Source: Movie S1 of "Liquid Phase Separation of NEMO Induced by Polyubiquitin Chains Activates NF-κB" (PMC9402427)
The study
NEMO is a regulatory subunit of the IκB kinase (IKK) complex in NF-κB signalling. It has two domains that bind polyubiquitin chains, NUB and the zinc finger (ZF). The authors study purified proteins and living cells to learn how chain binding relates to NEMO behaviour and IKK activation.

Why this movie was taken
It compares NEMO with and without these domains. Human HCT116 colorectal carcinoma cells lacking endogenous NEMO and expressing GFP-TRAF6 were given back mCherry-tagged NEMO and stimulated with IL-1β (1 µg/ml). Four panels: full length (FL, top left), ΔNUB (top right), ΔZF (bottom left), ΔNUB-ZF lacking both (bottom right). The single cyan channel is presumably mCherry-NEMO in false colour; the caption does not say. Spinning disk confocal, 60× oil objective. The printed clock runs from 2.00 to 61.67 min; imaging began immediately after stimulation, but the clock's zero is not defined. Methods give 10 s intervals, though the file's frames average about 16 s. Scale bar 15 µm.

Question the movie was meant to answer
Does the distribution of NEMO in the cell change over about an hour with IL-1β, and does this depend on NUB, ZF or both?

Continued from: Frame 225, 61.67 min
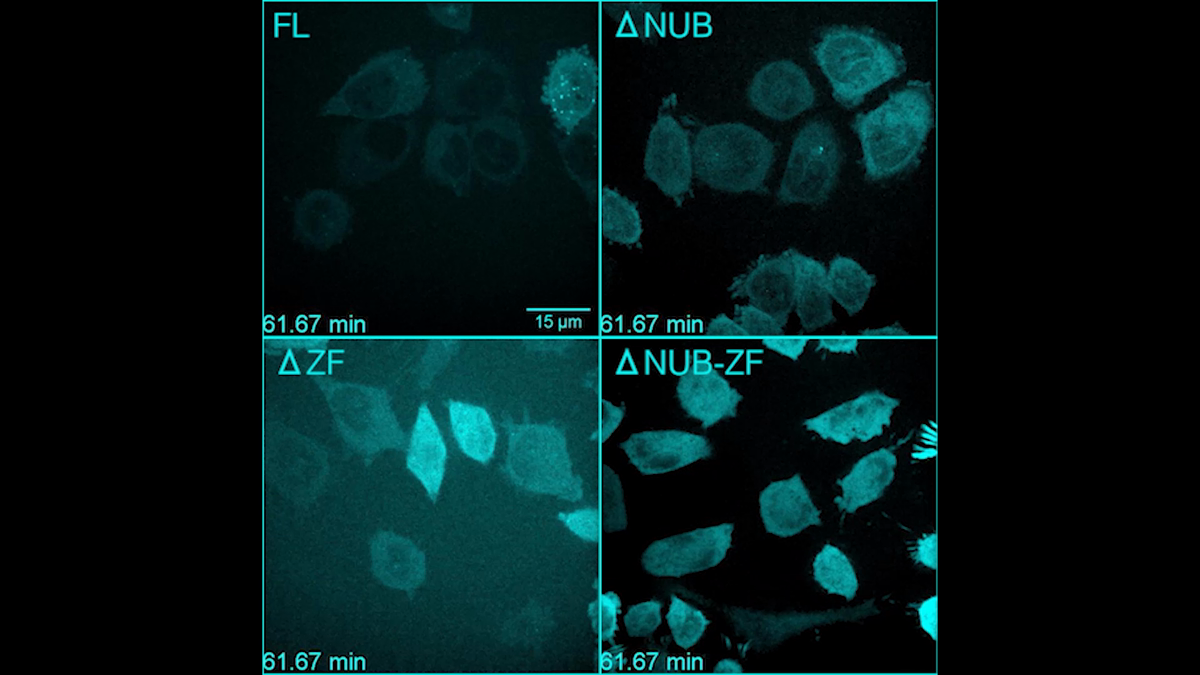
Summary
NEMO links IL-1β signalling to the IKK kinases. In other work, TRAF6 and other ligases build ubiquitin chains, and NEMO, bound through NUB and ZF, brings IKK to them for activation. Chains and NEMO dimers, each offering several binding sites, can probably crosslink into clusters.

At 2 min, most NEMO was diffuse and cytoplasmic in all lines, though full-length NEMO already had some foci. Full-length foci rose from about 25 in the field to 34 at 9 min, 54 at 17 min and about 60 near 20–22 min, even in dim cells. In the dim central cell they then faded before they became fewer, while its diffuse NEMO held steady; across the field, numbers fell mainly after about 35 min, to about 17 at 62 min. Release of NEMO, perhaps by chain trimming, fits better than bleaching alone, though focal drift could contribute. The brightest cell kept intense foci throughout.

ΔNUB gathered mainly beside the nucleus in two cells, one from the start and one from about 17 min. ΔZF lost most of its early grains and made a few scattered points. The double mutant stayed essentially diffuse while its cells retracted.

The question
Partly answered. Full-length NEMO does change distribution: a minor fraction moves from diffuse cytosol into many dispersed foci (compare 2.00 with 16.83 and 20.67 min), which later fade and thin out (46.67 and 61.67 min). This appears to depend on both domains. ΔNUB and ΔZF make only sparse or juxtanuclear accumulations, and ΔNUB-ZF shows only one faint point, from about 15 to 31 min. In the paper's TNFα movie, too, only full-length NEMO shows a large wave, rising by 9 min and falling by 32 min.

The movie cannot show that IL-1β causes the foci, because it has no unstimulated frame or untreated control. It shows few cells, one field per line, with unequal expression and unequal background; bright diffuse NEMO could hide weak mutant foci. Chain binding and IKK activity are not shown. Losing foci need not mean losing signalling: in one study of mouse fibroblasts, NEMO lacking either domain still largely supported NF-κB activation by IL-1β but not by TNFα (PMC4703965), although other work disagrees.

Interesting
1. Full-length foci line the margin of some dim cells, clearly at 31.83 min. They may mark receptor complexes at the membrane or on early endosomes. I am moderately sure of the pattern, but not of its cause. Z-stacks with labelled IL-1 receptor, MyD88 and EEA1 would test this.

2. Both single mutants have juxtanuclear NEMO at 2 min, and ΔNUB keeps it for most of the hour; the central full-length cell has such a patch too, but the double mutant has almost none. One remaining domain may hold NEMO at a ubiquitin-rich site near the centrosome or Golgi, or at TRAF6 speckles, which form when TRAF6 is overexpressed (PMC5340530). I am fairly sure it exists, but unsure whether it needs IL-1β. Pre-stimulus imaging, the GFP-TRAF6 channel and organelle markers would help.

3. Double-mutant cells contract, covering about a third less area by 62 min and leaving probable retraction fibres, and their nuclei stand out less from the cytoplasm. Cell thickening or focal change is likeliest; NEMO entering the nucleus is possible. The double mutant also contracts in the TNFα movie, so this is not specific to IL-1β, and phototoxicity could cause it. Z-stacks with a nuclear marker, and unstimulated cells given the same light dose, would separate these.

